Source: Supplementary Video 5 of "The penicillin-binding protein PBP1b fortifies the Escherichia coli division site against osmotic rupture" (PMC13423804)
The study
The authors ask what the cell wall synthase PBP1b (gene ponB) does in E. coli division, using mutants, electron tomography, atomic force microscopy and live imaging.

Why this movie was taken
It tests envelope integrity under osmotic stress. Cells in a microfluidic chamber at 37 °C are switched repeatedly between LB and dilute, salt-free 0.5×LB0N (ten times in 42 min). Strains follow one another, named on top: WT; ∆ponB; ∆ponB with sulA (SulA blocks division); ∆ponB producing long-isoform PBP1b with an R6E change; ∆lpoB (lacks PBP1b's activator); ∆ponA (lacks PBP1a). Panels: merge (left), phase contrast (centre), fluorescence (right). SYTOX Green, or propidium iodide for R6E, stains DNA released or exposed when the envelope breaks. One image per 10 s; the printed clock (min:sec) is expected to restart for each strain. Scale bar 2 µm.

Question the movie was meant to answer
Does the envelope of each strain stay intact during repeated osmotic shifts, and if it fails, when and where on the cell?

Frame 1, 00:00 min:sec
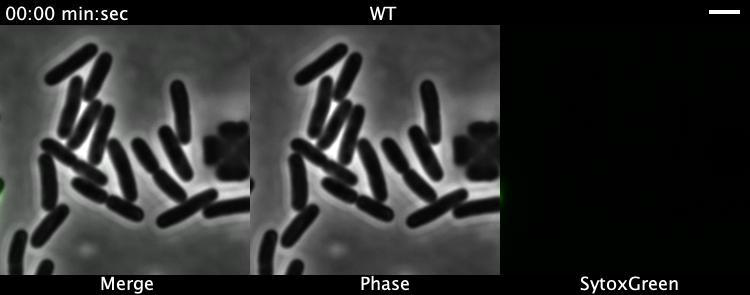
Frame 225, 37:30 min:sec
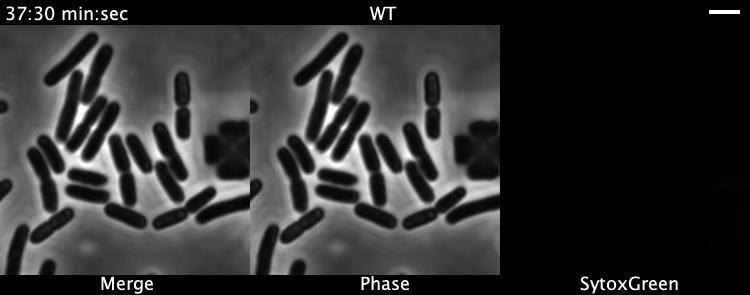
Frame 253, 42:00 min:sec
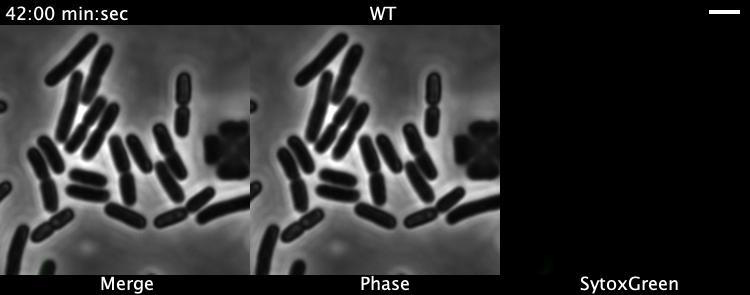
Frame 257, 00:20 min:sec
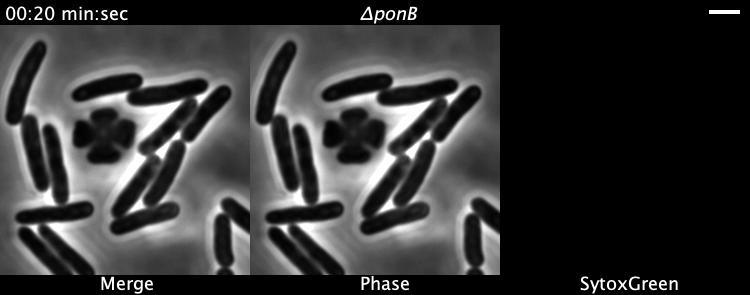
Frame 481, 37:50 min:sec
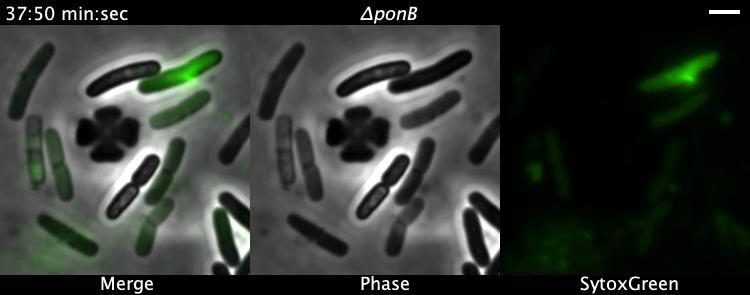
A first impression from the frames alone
Growth differs greatly between fields, which complicates the reading that SulA protects by blocking septa. Most wild-type and ∆ponB rods lengthen little over 42 min, whereas several ∆ponB+SulA filaments roughly double. Both strains meet nominally the same shifts. SulA cells therefore differ in growth as well as in lacking septa, and their only failing cell is the one rod that did not grow. Wall renewal or osmotic adjustment in actively growing cells could contribute to survival. Pre-culture, loading or induction differences could produce this contrast.

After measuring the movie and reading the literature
SulA-protected cells also grew much faster
In the one movie field showing that blocking division protects PBP1b-less cells from bursting, five of six tracked cells also grew much faster than cells in the unprotected field and the only one that leaked was the one that did not grow, but slow-growing cells of other strains survived, so growth is an uncontrolled difference rather than a shown cause.

The key tests are missing: this movie has no growth-matched ∆ponB and SulA cells, no second division block, no replicate fields and no marker of medium exchange. What follows is therefore a measured imbalance, not a mechanism.

PBP1b is thought to reinforce the E. coli division site. The live test is that ∆ponB cells burst during osmotic cycling but survive when SulA blocks division. The first reader noticed that SulA cells also grow far more, and that is correct. Five of six tracked SulA cells elongate at about 0.8-1.05 per hour; two followable to the end lengthen 1.9-fold. ∆ponB cells (n = 10) begin at about 0.5 per hour and stall by 9-13 min, when some are already failing. Wild type (n = 11) peaks near 0.4 per hour and then nearly stops, so 'grew normally' does not describe this example. The sixth SulA cell, wide and non-growing, is the only one to stain; it becomes permeable while staying phase dark.

I also asked whether the shifts act equally. All fields receive them. After correcting for growth, SulA cells change length less at most later shifts, about 5% against 8-9% in ∆ponB on return to LB. But the first shift is equal, ranges overlap at 4 min, and width changes do not separate the strains. A gentler shift in the SulA field is thus possible, not shown. The non-growing rod has the same length steps as its neighbours, hinting at the field rather than growth.

Does growth protect? Two things point that way: five of five SulA growers survive and the one non-grower stains; in the R6E field two growing cells survive while cells that failed grew little or shrank. More points against: 20 of 20 slow tracked cells of WT, M46L and ∆ponA stay unstained, one R6E non-grower stays unstained, and early growth does not predict failure time in ∆ponB (n = 7-10, low power). Slow growth is not sufficient for rupture; whether it matters specifically without PBP1b is untested.

The authors' septal reading still rests on replicated lysis curves, site scoring and R6E, with 500-1000 cells per experiment and strain. Cutting against a simple rule, three cells without a deep waist failed before three waisted ones in this field (by eye).

The nearest opened paper found SulA only partly suppressing ponB-related lysis in a tol-pal mutant. What is new here is small: a growth imbalance in one control.

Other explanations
(a) Septum removal alone explains survival, growth incidental: about 60% as the main cause (compatible with the above). For: 20 of 20 slow tracked WT, M46L and ∆ponA cells stay unstained; paper's replicated curves; 65% septal lysis in ∆ponB v 29% in ∆lpoB. Against: in this field p, q, s, without an obvious deep waist, fail near 14-15 min while 3 waisted cells w, x, y last about 30-39 min (by eye); no growth-matched arm.

(b) Growth or wall renewal protects: about 10% as main cause, 25% as contributor. For: in SulA 5 of 5 growers survive and 1 of 1 non-grower stains. In R6E the r4+r5 pair grows (about 38 to 61 and 36 to 59 px, hand-read) and both survive; of cells that failed, the SW constricted pair shrank (82 to 75 px over 1.5-5.5 min), NE barely grew (70 to 71 px), r3 grew little (43 to 44 px) and failed late. Against: R6E r1 did not grow and stayed unstained; r4/r5 look newly divided, so septum state is confounded; 20 of 20 slow cells in three other fields survive; in ∆ponB early growth does not predict failure time (Spearman -0.09, n = 7; -0.19, n = 10), too few to exclude a modest effect.

(c) Smaller or slower osmotic load in the SulA field: about 15% as contributor. For: growth-corrected length steps smaller in 5 filaments and in rod f. Against: widths and first shift do not differ; WT and ∆ponA take full steps and survive. Exchange speed not measurable.

(d) Growth measurement artefact: under 5%.

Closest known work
Nearest opened: PMC9111525 (passages). SulA only partly suppresses lysis of a ponB-depleted tol-pal mutant in no-salt LB, and SulA changed mecillinam lysis of WT in LB. Same: SulA used to separate septal from other lysis, with PBP1b loss. Differs: other mutant, bulk culture, no osmotic cycling, no single-cell growth.
PMC13423804 (source, opened): same movie, septal conclusion; no growth comparison in the passages read.
PMC7002073 (passages): low PBP1ab weakens the wall and raises death after one downshock at unchanged growth rate; no SulA.
PMC6222198 (passages): survival depends on downshock rate in MscL-only cells; not PBP1b.
PMC8418109 (passages): elongation and constriction after hyperosmotic shock. PMC4040581 (Rojas 2014) could not be opened.
Left as new: only the measured growth imbalance between these two example fields, a caveat on a control.

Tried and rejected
SulA field never shifted: rejected. My first claim that SulA cells 'deformed less': narrowed after growth correction and a width test; only later length steps are smaller. Growth predicting ∆ponB failure time: no correlation, low power. Early R6E tracking failed at threshold 50; repeated at 80 for a few cells, with the final chain end (100 px) unreliable because its line was cut short, so hand-read poles are quoted. ∆lpoB growth not measured, cells move out. Stain as cause of step size: M46L and R6E both use PI yet differ.

